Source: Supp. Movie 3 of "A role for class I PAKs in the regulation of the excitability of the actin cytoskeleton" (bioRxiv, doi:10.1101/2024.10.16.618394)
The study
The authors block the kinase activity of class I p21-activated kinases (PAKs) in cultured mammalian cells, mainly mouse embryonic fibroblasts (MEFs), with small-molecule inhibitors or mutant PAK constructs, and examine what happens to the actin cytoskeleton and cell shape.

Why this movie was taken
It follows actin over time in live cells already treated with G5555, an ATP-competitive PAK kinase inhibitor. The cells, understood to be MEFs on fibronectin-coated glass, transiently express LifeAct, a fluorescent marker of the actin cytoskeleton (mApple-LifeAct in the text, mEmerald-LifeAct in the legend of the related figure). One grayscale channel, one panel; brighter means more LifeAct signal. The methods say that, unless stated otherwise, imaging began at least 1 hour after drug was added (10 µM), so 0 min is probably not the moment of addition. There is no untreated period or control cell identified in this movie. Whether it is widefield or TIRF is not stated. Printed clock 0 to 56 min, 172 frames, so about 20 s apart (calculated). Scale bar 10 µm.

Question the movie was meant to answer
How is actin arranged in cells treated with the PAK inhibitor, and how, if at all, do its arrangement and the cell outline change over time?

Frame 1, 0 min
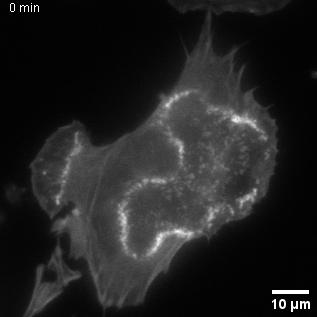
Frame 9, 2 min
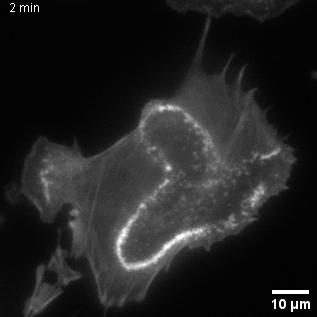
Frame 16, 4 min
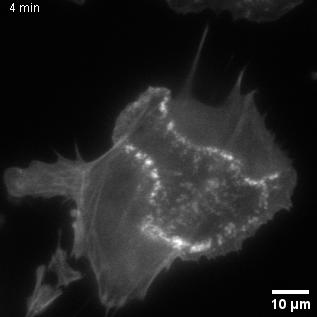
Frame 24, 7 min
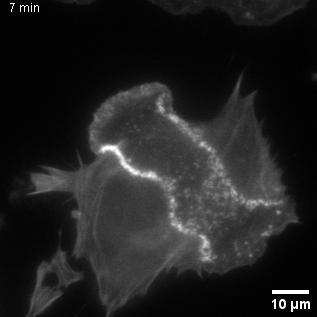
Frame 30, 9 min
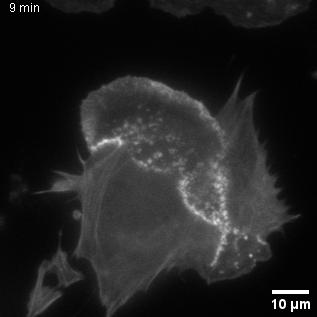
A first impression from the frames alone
Active cortex can be born in the interior, whereas smooth cortex seems to invade from the margin. Frames: new active domains ignite inside the cell at about 11 and 15 to 17 min. Clear smooth incursions start at the edge: upper left at 20 min, upper right corner at 25 to 26 min, lower tip at 36 min and left shoulder at 47 min. No fully bounded smooth island is evident inside active cortex, with the weak dim oval after 35 min as the possible exception. Inference: the two states have different triggers, perhaps chemical excitation for one and loss of edge adhesion or a rise in tension for the other.

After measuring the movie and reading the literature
Actin patches can start inside; calm cortex, both
In one cell treated with a PAK inhibitor, one of two examined actin patches clearly started well inside the cell, whereas calm cortex mostly returned by growth of calm areas already at the edge, but another cell in the same study opened a calm-looking hole inside a patch, so no edge-only rule holds.

Tests that did not come out or could not be run come first. Tension, adhesion, PIP3 and PTEN were not measured in this cell, so the two-trigger idea is untested. Automatic counting of births failed: the classifier mislabels quiet active interior. The counts are therefore of named events read by eye, in one cell.

The cell carries a dark, puncta-filled area bounded by a bright actin rim (active) and an even, fibrous area outside it (smooth). Of two named interior active births, one is clear. At frames 47-50 specks in smooth cortex grow into a ring about 13 µm from the cell edge and 13-15 µm from the main front. Even this ring follows the collapse of another, with active remnants about 7 µm away, so it may be seeded. The other ring (frame 33) appears about 3 µm from a retreating tip of the main domain and is probably shed from it.

Of four named smooth incursions, one is plausibly a new start at the margin: the left shoulder, where a 3 µm strip widens to 6 µm. The other three grow from smooth margin or flanks already present, although the line profiles meant to measure this were noisy. Two calm areas inside the active domain, the late oval and a patch near frame 59, remain undecided and would count against a margin-only origin.

Other cells break the rule. In Movie 5 (B16F1) a patch starts about 20 µm from the edge; between frames 85 and 86 a fixed point inside it falls from 86 to 63 grey levels while its surroundings stay above 80. The hole is enclosed only for a few frames and has opened by about frame 90. In Movie 2 active domains start at the tail and margin. So 1 of 4 other movies repeats a clear interior active start, and 2 of 4 contradict the asymmetry.

The simplest account, inferred, is one two-state PI3K/PIP3-actin system whose fronts advance and reverse. Sister cells show PIP3 inside the rings and PI3K dependence.

The paper reports rings forming within the cell and marks the first one in Fig. 3C; it does not compare origins in the text read. The contrast of single-site actin starts with border entry of PTEN was stated in Dictyostelium in 2011, and reversing fronts are modelled for fibroblast dorsal ruffles. What remains is an ordinary, incomplete case in one PAK-inhibited fibroblast.

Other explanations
1) Two different triggers, excitation versus edge de-adhesion or tension (first reader). For: incursions touch retracting, spiky edges. Against: only 1 of 4 is plausibly new at the edge; Movie 5 hole has no edge contact. Untested. About 12%.
2) Border entry of a PTEN-like antagonist, as in Dictyostelium. For: same geometry in print; Movie 6 band meets the edge. Against: PTEN not imaged; Movie 5 hole. About 15% as main cause; overlaps with the best explanation.
3) Optical or thickness effects, such as a nuclear shadow for the oval. There is another faint round outline in the smooth cell body, but no nuclear marker. May explain the oval, not the rings. About 8%.

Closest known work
PMC3199247 (opened at search-term passages), Dictyostelium recovering from latrunculin: actin transitions "propagate as waves that are initiated at single sites by the amplification of spontaneous fluctuations", PTEN binding is "consistently induced at, and progresses from, the border" of a PTEN-occupied area. Same: local start versus border entry as different modes. Differs: amoeba, PTEN marker, no PAK inhibitor. What is left as new: only its occurrence in a PAK-inhibited fibroblast, in one cell and incompletely. PMC5481797 (opened at search-term passages), fibroblast CDRs: spot start, expansion, reversal near edge or nucleus, collapse, bistable model. Differs: dorsal rings that do not reach the edge. PMC3206032 (not opened): ventral F-actin waves in MEFs. PMC4289068 (not opened): CDR cycles, spirals, annihilation.

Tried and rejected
Two-state classifier with space-time births: agrees on ring 2, but gives 14 active and 34 smooth "births", many on debris or in quiet active interior; not used as a count. Taken literally, it would put a number of smooth births far from the edge, against the finding. "Enclosed smooth islands in 132 frames" rejected for the same reason. Duplicates, bleaching and saturation excluded. Late oval as smooth island: undecided. Edge-strip profiles: noisy, failed at the upper right corner. Automatic holes in Movie 5 appear from frame 82 at varying places (11-34 µm² before frame 86), so the fixed-point reading is used instead.

